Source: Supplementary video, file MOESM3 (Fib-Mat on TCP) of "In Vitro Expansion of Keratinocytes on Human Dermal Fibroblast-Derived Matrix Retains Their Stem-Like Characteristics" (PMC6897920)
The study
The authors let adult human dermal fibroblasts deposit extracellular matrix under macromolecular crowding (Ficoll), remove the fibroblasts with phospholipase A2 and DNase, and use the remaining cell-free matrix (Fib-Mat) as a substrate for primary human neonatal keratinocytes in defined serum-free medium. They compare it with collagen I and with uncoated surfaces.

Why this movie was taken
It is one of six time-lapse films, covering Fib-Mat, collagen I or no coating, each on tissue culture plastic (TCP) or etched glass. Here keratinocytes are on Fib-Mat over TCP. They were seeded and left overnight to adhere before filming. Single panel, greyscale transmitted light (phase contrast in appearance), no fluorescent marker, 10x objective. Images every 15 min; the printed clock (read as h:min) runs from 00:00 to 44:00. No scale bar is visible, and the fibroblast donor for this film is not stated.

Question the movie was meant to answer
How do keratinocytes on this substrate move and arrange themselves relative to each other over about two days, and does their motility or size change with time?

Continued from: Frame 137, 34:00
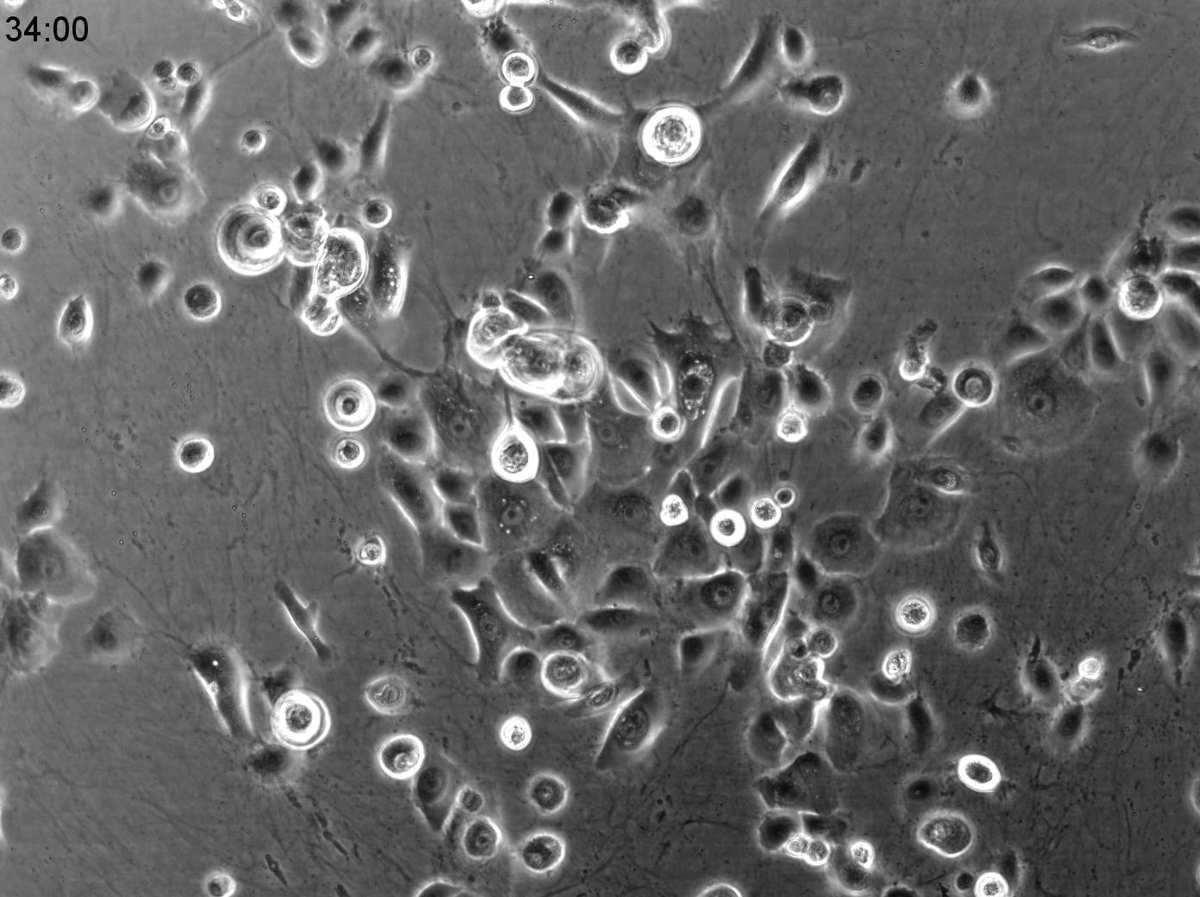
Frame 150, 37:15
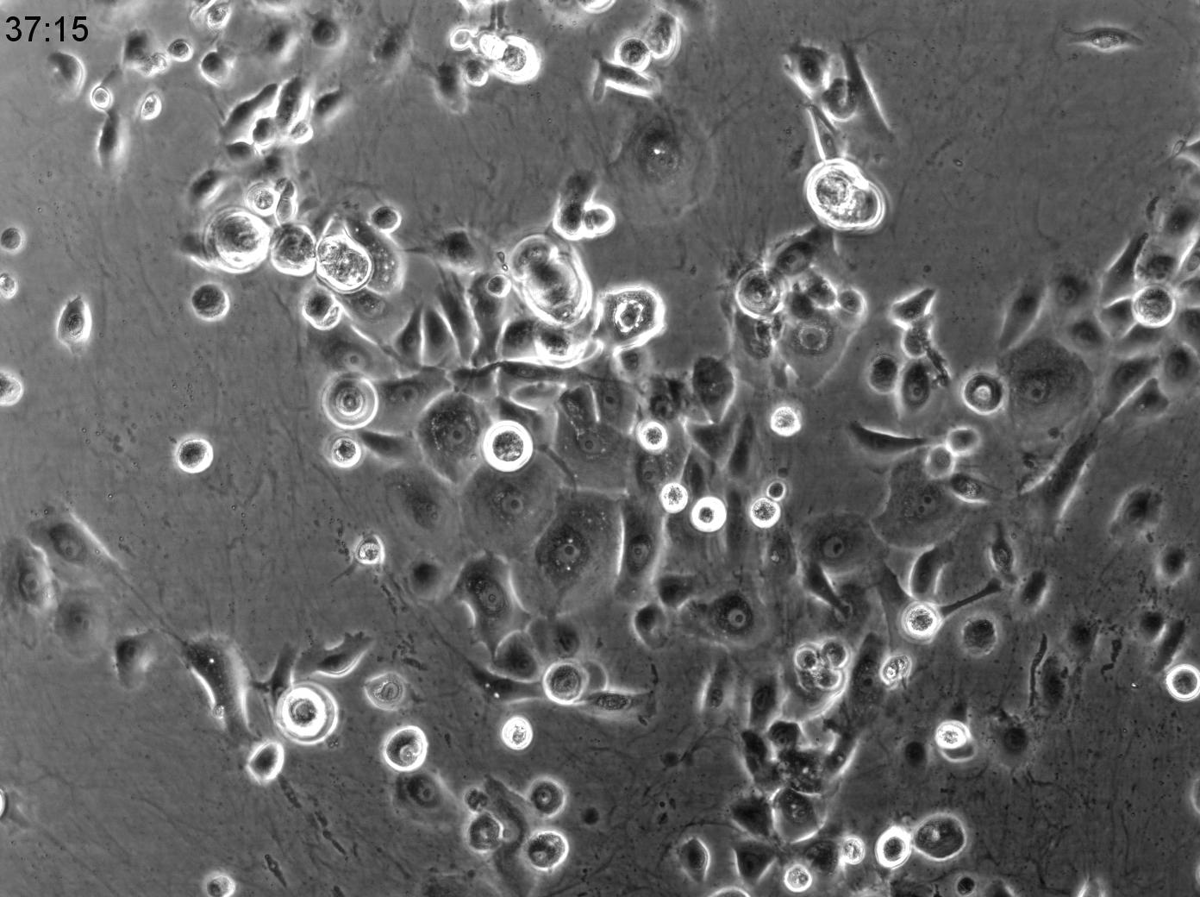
The central keratinocytes are sorting into a slow, broad core and a restless fringe. By 37:15 several thin, wide cells with clear nuclei border one another in the centre, while small crawlers keep rearranging around them and the join to the lower-right cluster loosens again. Sustained spreading may give these cells more adhesion and less speed, possibly with early differentiation, which this film cannot test.

The large round body from the cable leaves the broad disc-shaped cell by 34:45 and later travels downward with elongated cells attached; by 37:15 it has two lobes, so it may hold more than one cell. The disc cell is exposed, wide and almost unmoved, so its earlier narrowing did not last. The clumped round cells turn upright again as a unit.

The teardrop loses its tail by 34:30 and stays round, fitting release of its last tether. The ragged granular cell spreads into a concave polygon, still present at 37:00, then contracts within 15 min, without dividing; so fast a change points to contraction after adhesions let go. Small cells still proliferate: one to the right of the colony becomes a doublet by 35:30 and two flat cells by 36:00, a probable division.

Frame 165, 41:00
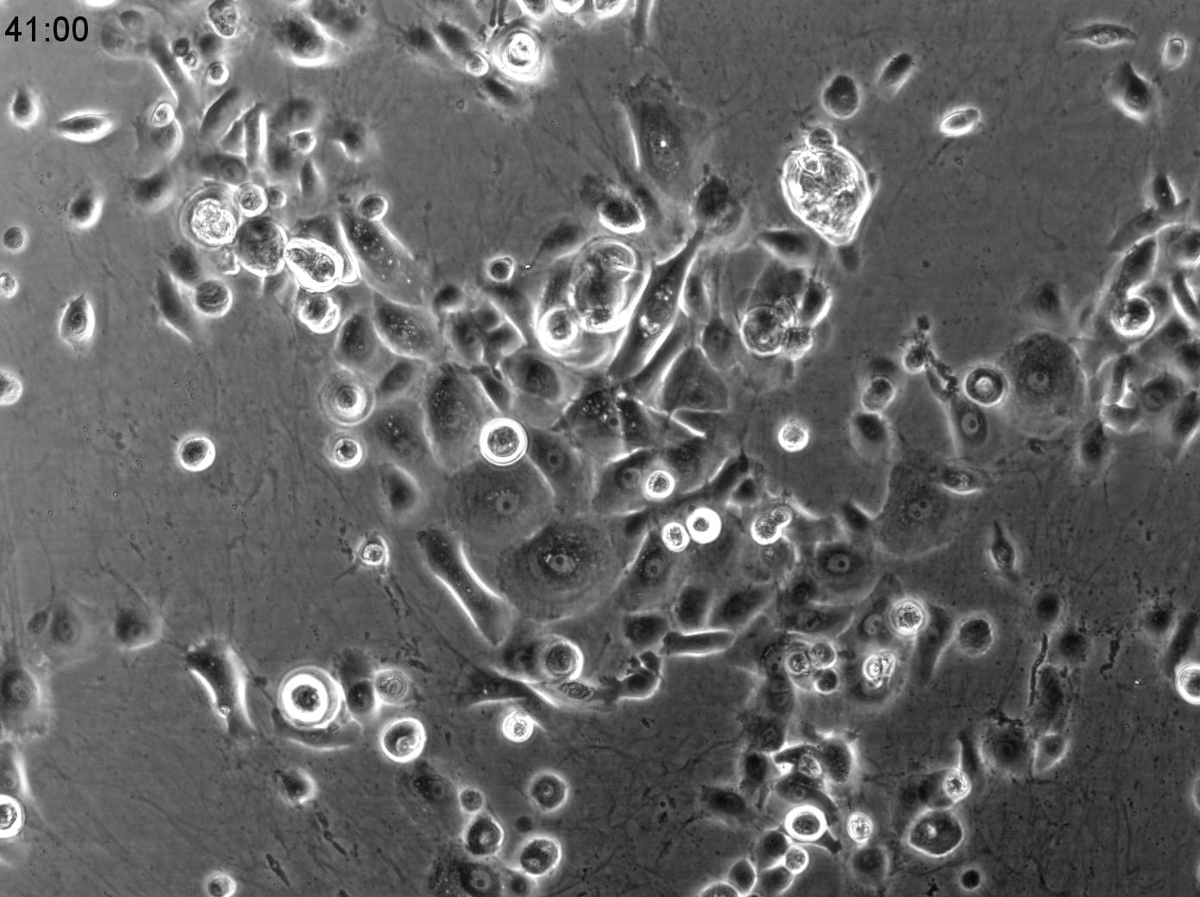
The sorting into a slow, broad core and a quick fringe largely persists. Two wide, thin keratinocytes in the colony centre keep their place and neighbours for nearly four hours, while small crawlers repack around them and close the gap to the round-cell group on the upper right. Yet a third core cell, broad and granular at 37:15, narrows into a dark polygon by 40:30. Spreading is therefore still reversible, which weakens enlargement alone as evidence of differentiation. Single crawlers also scatter over open matrix at the upper edges, so cohesion remains local.

The contracted ragged granular cell re-extends by 38:00 into a spindle that lengthens and swings upright, again probably cycling adhesion and contraction. The broad disc-shaped cell narrows around 39:00, then re-spreads with a ragged margin.

The large round body is drawn down and back up, then nearly stops once its elongated crawlers let go by 40:30, as expected of a passenger. Its two lobes merge into one coarse, wider outline by 39:45, so it may be an aggregate or fused cells; swelling of a degenerating cell is also possible.

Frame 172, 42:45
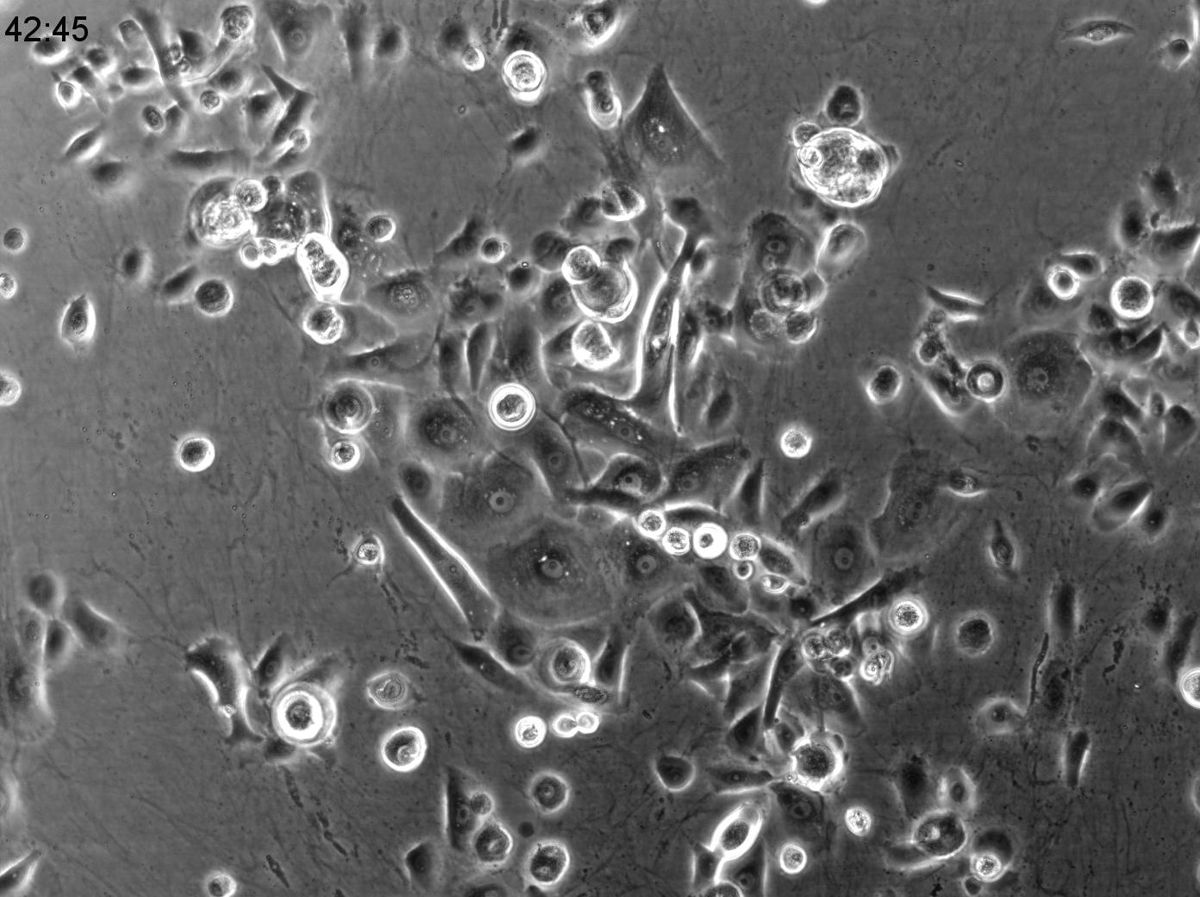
The slow core and quick fringe persist: the two broadest central keratinocytes keep their places and their shared border while the cells around them change shape. At the core's outer edge, a strap-like cell widens into a triangle by 42:00, then narrows into a long spindle by 42:45. The dark granular core cell goes from ragged polygon to stretched bar, again fitting cycles of adhesion and actomyosin pulling.

Below the core, small crawlers draw out into thin spindles converging on one point, so the fringe is still fast. Separate round cells there are gathered into a row along stretched cells by 42:45, probably carried by those cells.

The large round mass loses its teardrop outline and becomes nearly spherical by 42:00, with no sustained spreading, so degeneration or a rounded aggregate now seems likelier. Below the colony, a newly rounded cell at 42:30 is a small doublet by 42:45; division is likely, but fragmentation cannot be excluded.

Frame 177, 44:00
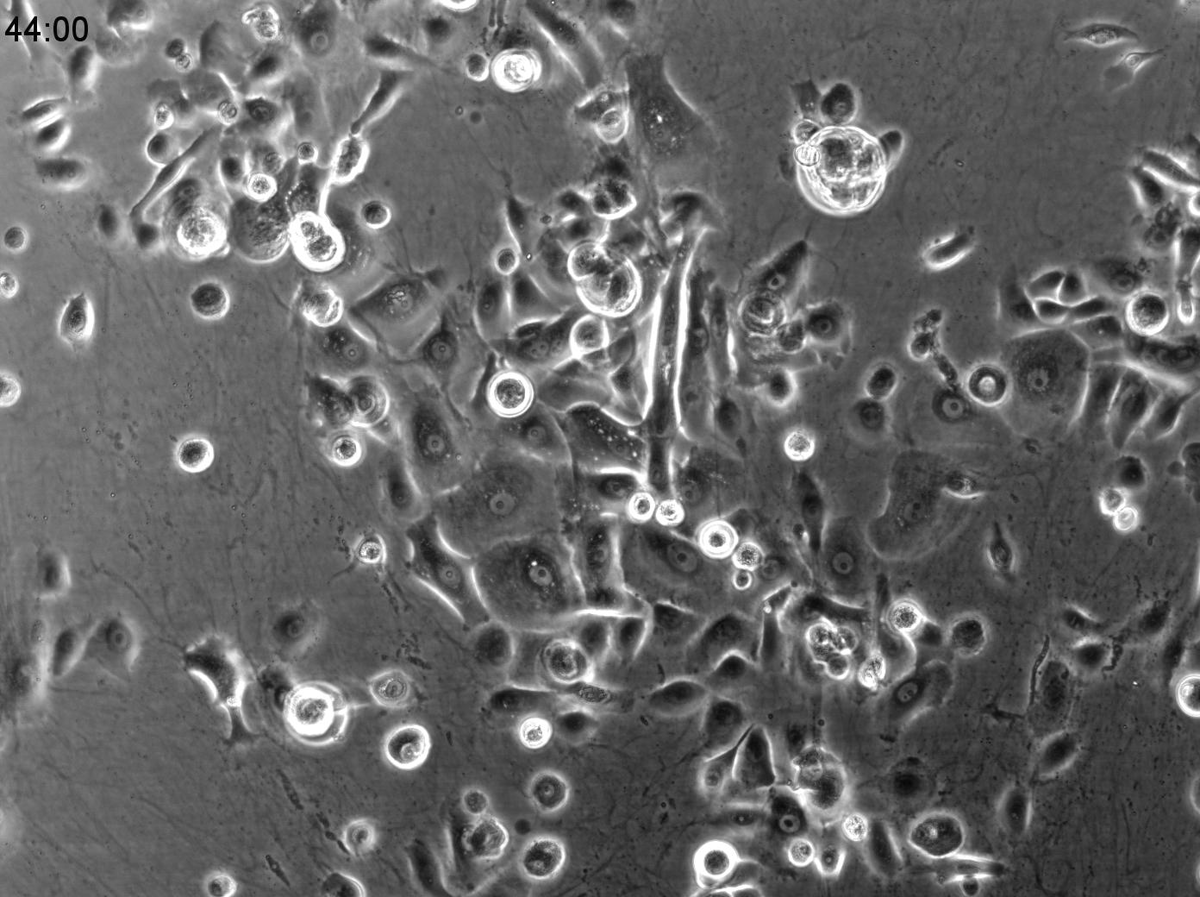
The slow, broad core and fast fringe last to the end of the film. The two broad central keratinocytes stay put, though one is squared off as a narrow cell abuts it along a straight border, and a neighbour spreads wide beside them. The strap-like cell widens into a concave polygon by 43:15 and the dark granular cell by 43:30, more turns of the adhesion and contraction cycle. The ragged granular cell instead stretches beside the round-cell clump into a very long, straight, bright-edged spindle, several cell lengths from end to end, probably pulled taut between its anchors. The fringe's converging spindles give way to small polygons by 43:45.

The doublet below the colony is no longer bright by 43:00, and flat cells lie there later, which favours division over fragmentation. On the right, a cell rounds at 43:45 and is a doublet by 44:00, probably another division.

Over 44 hours, then, these keratinocytes stayed motile and dividing in loose, remodelling colonies. Some enlarged and slowed; small crawlers did not visibly slow. Whether the fibroblast matrix causes this needs the collagen and uncoated films and cell tracking.

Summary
Primary keratinocytes on a fibroblast-derived matrix act as restless epithelial cells: lamellipodial traction probably drives crawling, while weak cell-cell contacts let them gather, pull on one another and part. At 00:00 they are scattered singles, loose chains and small patches. Crawlers soon swap neighbours, and probable divisions (round cell, doublet, two flat cells) recur from 00:30 to 44:00. The central patch repeatedly packs and opens: compact at 14:15, an elongated network at 18:15, compact at 22:30, streaming at 26:45, and merged with the lower-right cluster from 31:15 to 34:00 before that join loosened. At the upper margin, a broad flat body with several visible nuclei is drawn from about 06:15 into a tense cable, which collapses by 22:30 into a large round body; crawlers then carry this to the disc-shaped cell by 34:00. Broad, thin cells became more common, and by 37:15 a slow, broad core sat within a fringe of small, quick cells, a pattern that lasted to 44:00. Many isolated round cells hardly moved. Bare matrix remained at the end, so the cells formed larger, locally cohesive colonies without closing a sheet.

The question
The movie answers partly. The keratinocytes move individually and in short-lived chains, then occupy larger but still remodelling colonies (compare 00:00, 25:00, 34:00 and 44:00). Some cells clearly enlarge in spread area: wide, thin cells are prominent at 34:00 and 44:00 but not at 00:00. These shift little, whereas small crawlers do not slow: isolated moving cells typically step about a quarter of a cell length per 15 min both early and late. Size and motility therefore appear linked within a mixed population. Covered area rises from roughly two fifths to just over half of the field, while the share of cell outline that changes per 15 min falls only modestly, so crowding could also slow the core. Spread area is not cell volume, and some enlargement reversed. In the collagen film on plastic, rough measures of outline change show no decline over time either, so continued crawling alone does not show an effect of Fib-Mat; that needs true cell tracking in all films.

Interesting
First, some round keratinocytes travel only while touching spread crawlers. One beside the central patch moved until its crawler let go at 08:15, though a ragged spread margin stayed beneath it. A round doublet stayed nearly fixed for about 25 h, then its upper member was moved by more than its own width by 26:30 after crawlers touched it, while the lower one stayed. They may be weakly attached, differentiating or dying cells towed by neighbours. Moderately sure of carriage, unsure of their state. Test with viability and involucrin markers, and cadherin blocking.

Second, cells seem to gather loose material. The dark streak, extended at 00:00, jumps within 15 min with no crawler in contact, is drawn into an arc by 22:30 and crumples into the right-hand group by 25:30. It could be matrix remodelling or clearing of fibroblast residue. Moderately sure of traction for the later steps, unsure of composition. Test with labelled fibronectin or collagen, a DNA stain, and a myosin inhibitor.

Third, a ragged granular cell collapses and re-spreads twice without dividing (31:45 to 33:00, and 37:15 to 38:00), and a separate granular cell contracts by 25:00 and re-spreads by 25:15, suggesting adhesion and contraction cycles rather than death. Sure of reversibility, less so of cell type. The cable, with several nuclei, may be a giant or fused keratinocyte, joined cells or a leftover fibroblast. Test with paxillin and myosin reporters, and vimentin and keratin staining.

